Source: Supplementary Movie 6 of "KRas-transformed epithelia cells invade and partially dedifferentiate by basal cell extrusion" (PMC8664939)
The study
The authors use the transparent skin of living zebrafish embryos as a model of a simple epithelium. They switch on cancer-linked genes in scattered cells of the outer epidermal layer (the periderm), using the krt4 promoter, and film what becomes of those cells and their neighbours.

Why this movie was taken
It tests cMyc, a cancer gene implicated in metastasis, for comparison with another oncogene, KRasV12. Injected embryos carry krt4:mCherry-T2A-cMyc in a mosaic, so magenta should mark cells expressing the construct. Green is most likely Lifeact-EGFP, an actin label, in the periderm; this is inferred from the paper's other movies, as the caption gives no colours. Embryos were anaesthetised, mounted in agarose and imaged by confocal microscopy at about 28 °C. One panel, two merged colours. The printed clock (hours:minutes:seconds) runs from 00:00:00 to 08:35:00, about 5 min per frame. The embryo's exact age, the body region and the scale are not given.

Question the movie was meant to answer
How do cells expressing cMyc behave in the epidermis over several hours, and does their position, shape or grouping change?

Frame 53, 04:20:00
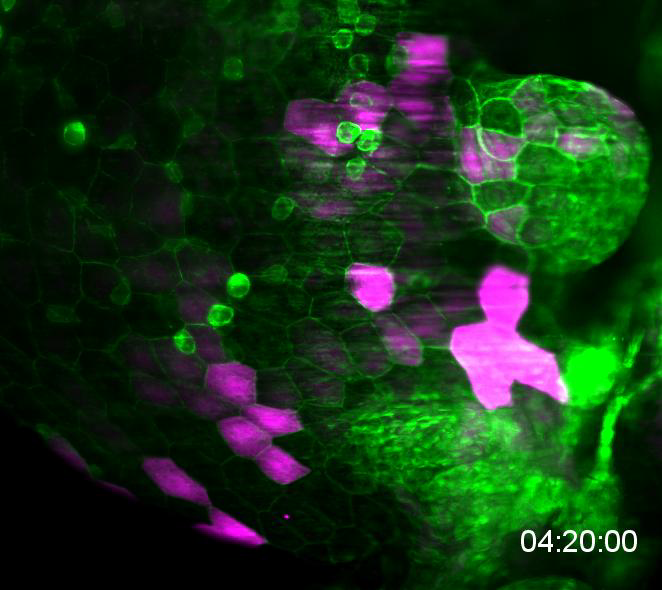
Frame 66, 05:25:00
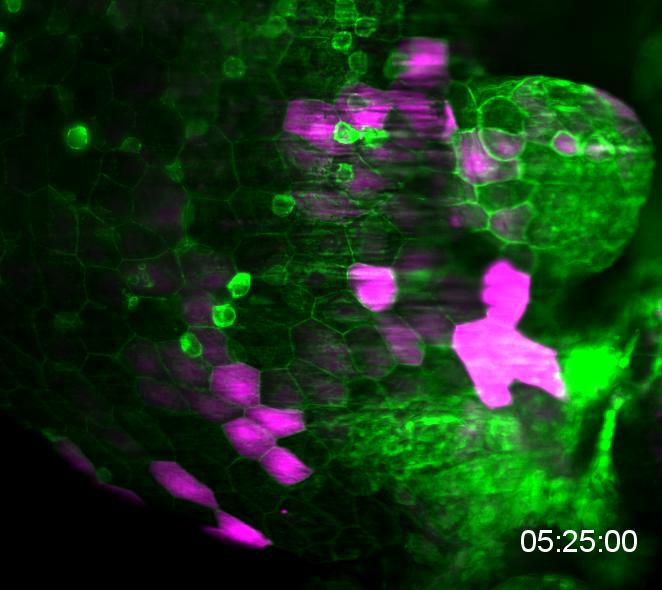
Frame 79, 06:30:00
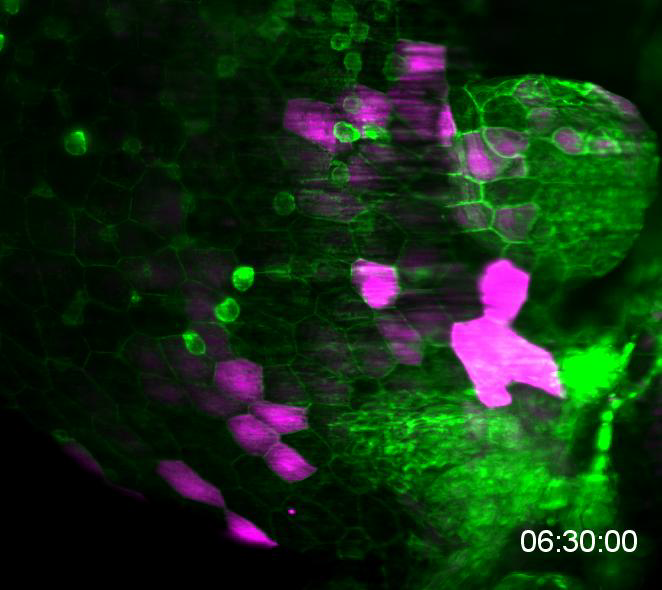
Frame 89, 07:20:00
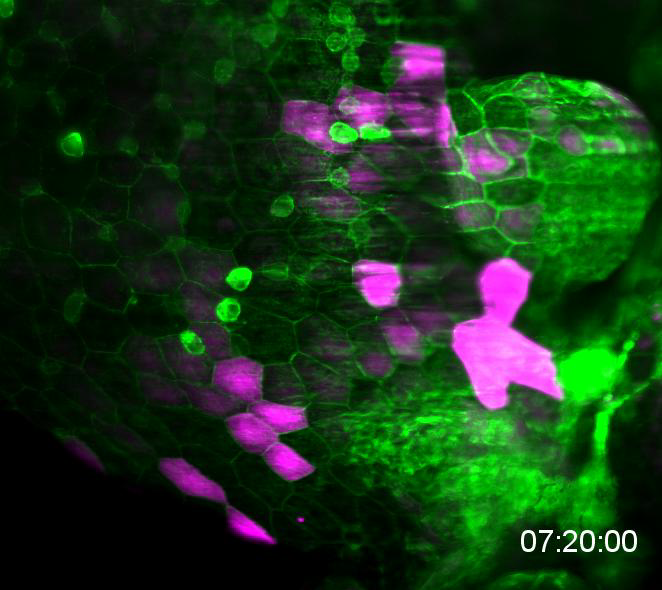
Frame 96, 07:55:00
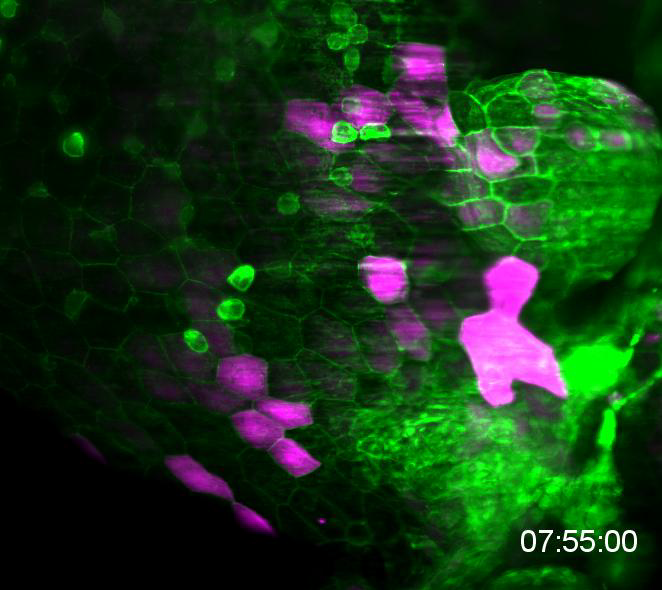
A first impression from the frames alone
A cMyc-positive cell becomes two compact bodies within one 5-min step, and both persist for about 4 h. Seen: the cell gains a strong actin edge by about 04:15. It is one elongated profile at 04:35 and two mCherry-containing bodies with actin around them from 04:40. They move slightly apart and remain to 08:35, dimmer and still small and rounded. Known: dividing epithelial cells usually round up and then respread; apoptotic fragments are usually cleared or lost. Inference: division is simplest, but the lack of seen rounding, the apparent size difference and the failure to flatten are odd for periderm daughters. Alternatives are asymmetric or failed resettling after division, severing during extrusion, or fragmentation with retained pieces. It is the only abrupt change of state in an expressing cell, and it is one case.

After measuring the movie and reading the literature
One cMyc skin cell probably divides on film
One fish skin cell carrying the cancer gene cMyc compacts for about an hour, splits into two within five minutes, and both halves stay side by side for nearly four hours, which is most simply an ordinary cell division.

What is missing comes first: there is no nuclear label, z-stack, caspase reporter or mCherry-only control, so division cannot be proved. This is one cell in one embryo, in the only cMyc film.

On the upper face of the bulge, that cell becomes two. It is one mass at 04:35 and two bodies at 04:40. The axial mCherry profile goes from almost no valley (0.96 of the lower peak) to 0.58 in that step and 0.34 by frame 60, and stays two-peaked to frame 103. Red at the gap falls while membrane green rises. There is no duplicated frame or jump.

Two points in the original note need correcting. Green is cldnB:lyn-EGFP, a membrane label, not actin. And the cell does compact first: red area falls 31% over frames 44-54, while a control cell on the same bulge grows slightly and one elsewhere shrinks 9%. Its core contrast also falls, unlike the controls, although std/mean hardly changes. Rounding is partial. Which body looks larger changes later, so asymmetry is not supported.

Ordinary division explains this best, at about 85%. The paper's dying cell breaks into many pieces and largely fades in two hours, and its apically extruding cell rounds up whole and vanishes. A bright horizontal streak appears with the split; it blurs the right-hand body but runs along the pair, so it does not explain the gap, though a projection effect stays possible without the stack. The left daughter still looks round near the end, but this face seems increasingly edge-on (inference).

The paper does not mention the event. Supplementary Fig. 1f brackets it with stills at 3:50 and 8:35, and Fig. 1 shows no cMyc. The authors claim only no masses, extrusion or invasion, which a division does not contradict. A referee asked for dividing cMyc cells to be counted, and the authors did not pursue it.

Division in this surface lineage is known: in periderm, minimal after 36 hpf (the nearest paper), and in the gastrula surface layer. Division without DNA copying is described in larval surface cells; it is not excluded, but nothing calls for it. What is left as new is one unmentioned split. I saw no second one in sampled frames, but made no cell-by-cell count, so this says nothing about whether cMyc changes division or its daughters.

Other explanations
1. Projection effect, or two overlapping cells revealed by tilt (about 7%). For: a bright horizontal streak crosses the right body and reaches the bulge edge from frame 57 (contrast up to 1.78 at frame 65), starting with the split; the z-stack is unavailable. Against: the streak runs along the pair while the gap cuts across it; no frame jump; total red roughly kept.
2. Apoptotic fragmentation (about 3%). Against: two smooth bodies for 3 h 55 min; the dying cell in Movie 7 breaks into many pieces and largely loses its green over about 2 h. One example, of a KRasV12 cell.
3. Extrusion with severing (about 3%). Against: both halves keep substantial mCherry and stay in place; in Movie 2 the cell rounds up whole and disappears. That film shows apical extrusion; the basal-extrusion movies were not opened, though Fig. 1d stills show one cell constricting to a point.
4. Asynthetic fission (division without DNA copying), or abnormal division (about 2%). Not excluded without a DNA label; nothing requires it.

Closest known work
Nearest: PMC4169241 (opened, passages): wild-type periderm cells proliferate, minimally after 36 hpf; with Myosin Vb loss proliferation persists and some head periderm cells stay rounded, which the authors separate from division. Same: periderm proliferation and rounded periderm cells. Differs: no cMyc, fixed-sample counts, no daughter pair followed.
PMC8034978 (opened, passages): live divisions in the zebrafish surface layer (EVL); wild-type daughters stay bridged about 26 min. Same: surface cells cleave into adjacent daughters. Differs: gastrula stage, no cMyc.
PMC10958491 (opened, passages): asynthetic fission of larval surface skin cells, citing Chan et al. 2022 (not opened). Differs: division without DNA replication, electron microscopy, no oncogene.
PMC4696517 (abstract only): mitotic rounding under confinement in MDCK cells.
Left as new: only that one cMyc-expressing surface cell in this published film splits, unmentioned by the paper.

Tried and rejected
Spliced or duplicated frames and sudden drift (rejected). First crop missed the cell. The first mask joined neighbours or the two halves (frames 52, 58, 61-72, 100), so profiles were used for the split and a neighbour-excluding window for compaction. Fixed-box controls in a check and two of four boxes in a check cut or missed cells and are not relied on. Frame 56 of a check averages in frame 57, so it is not used. Counting red peaks (62-85 per frame) did not give a cell count, because bright or striped cells give several peaks. A stable asymmetric division was rejected. Literature searches found no direct match for cMyc periderm division or failed respreading.

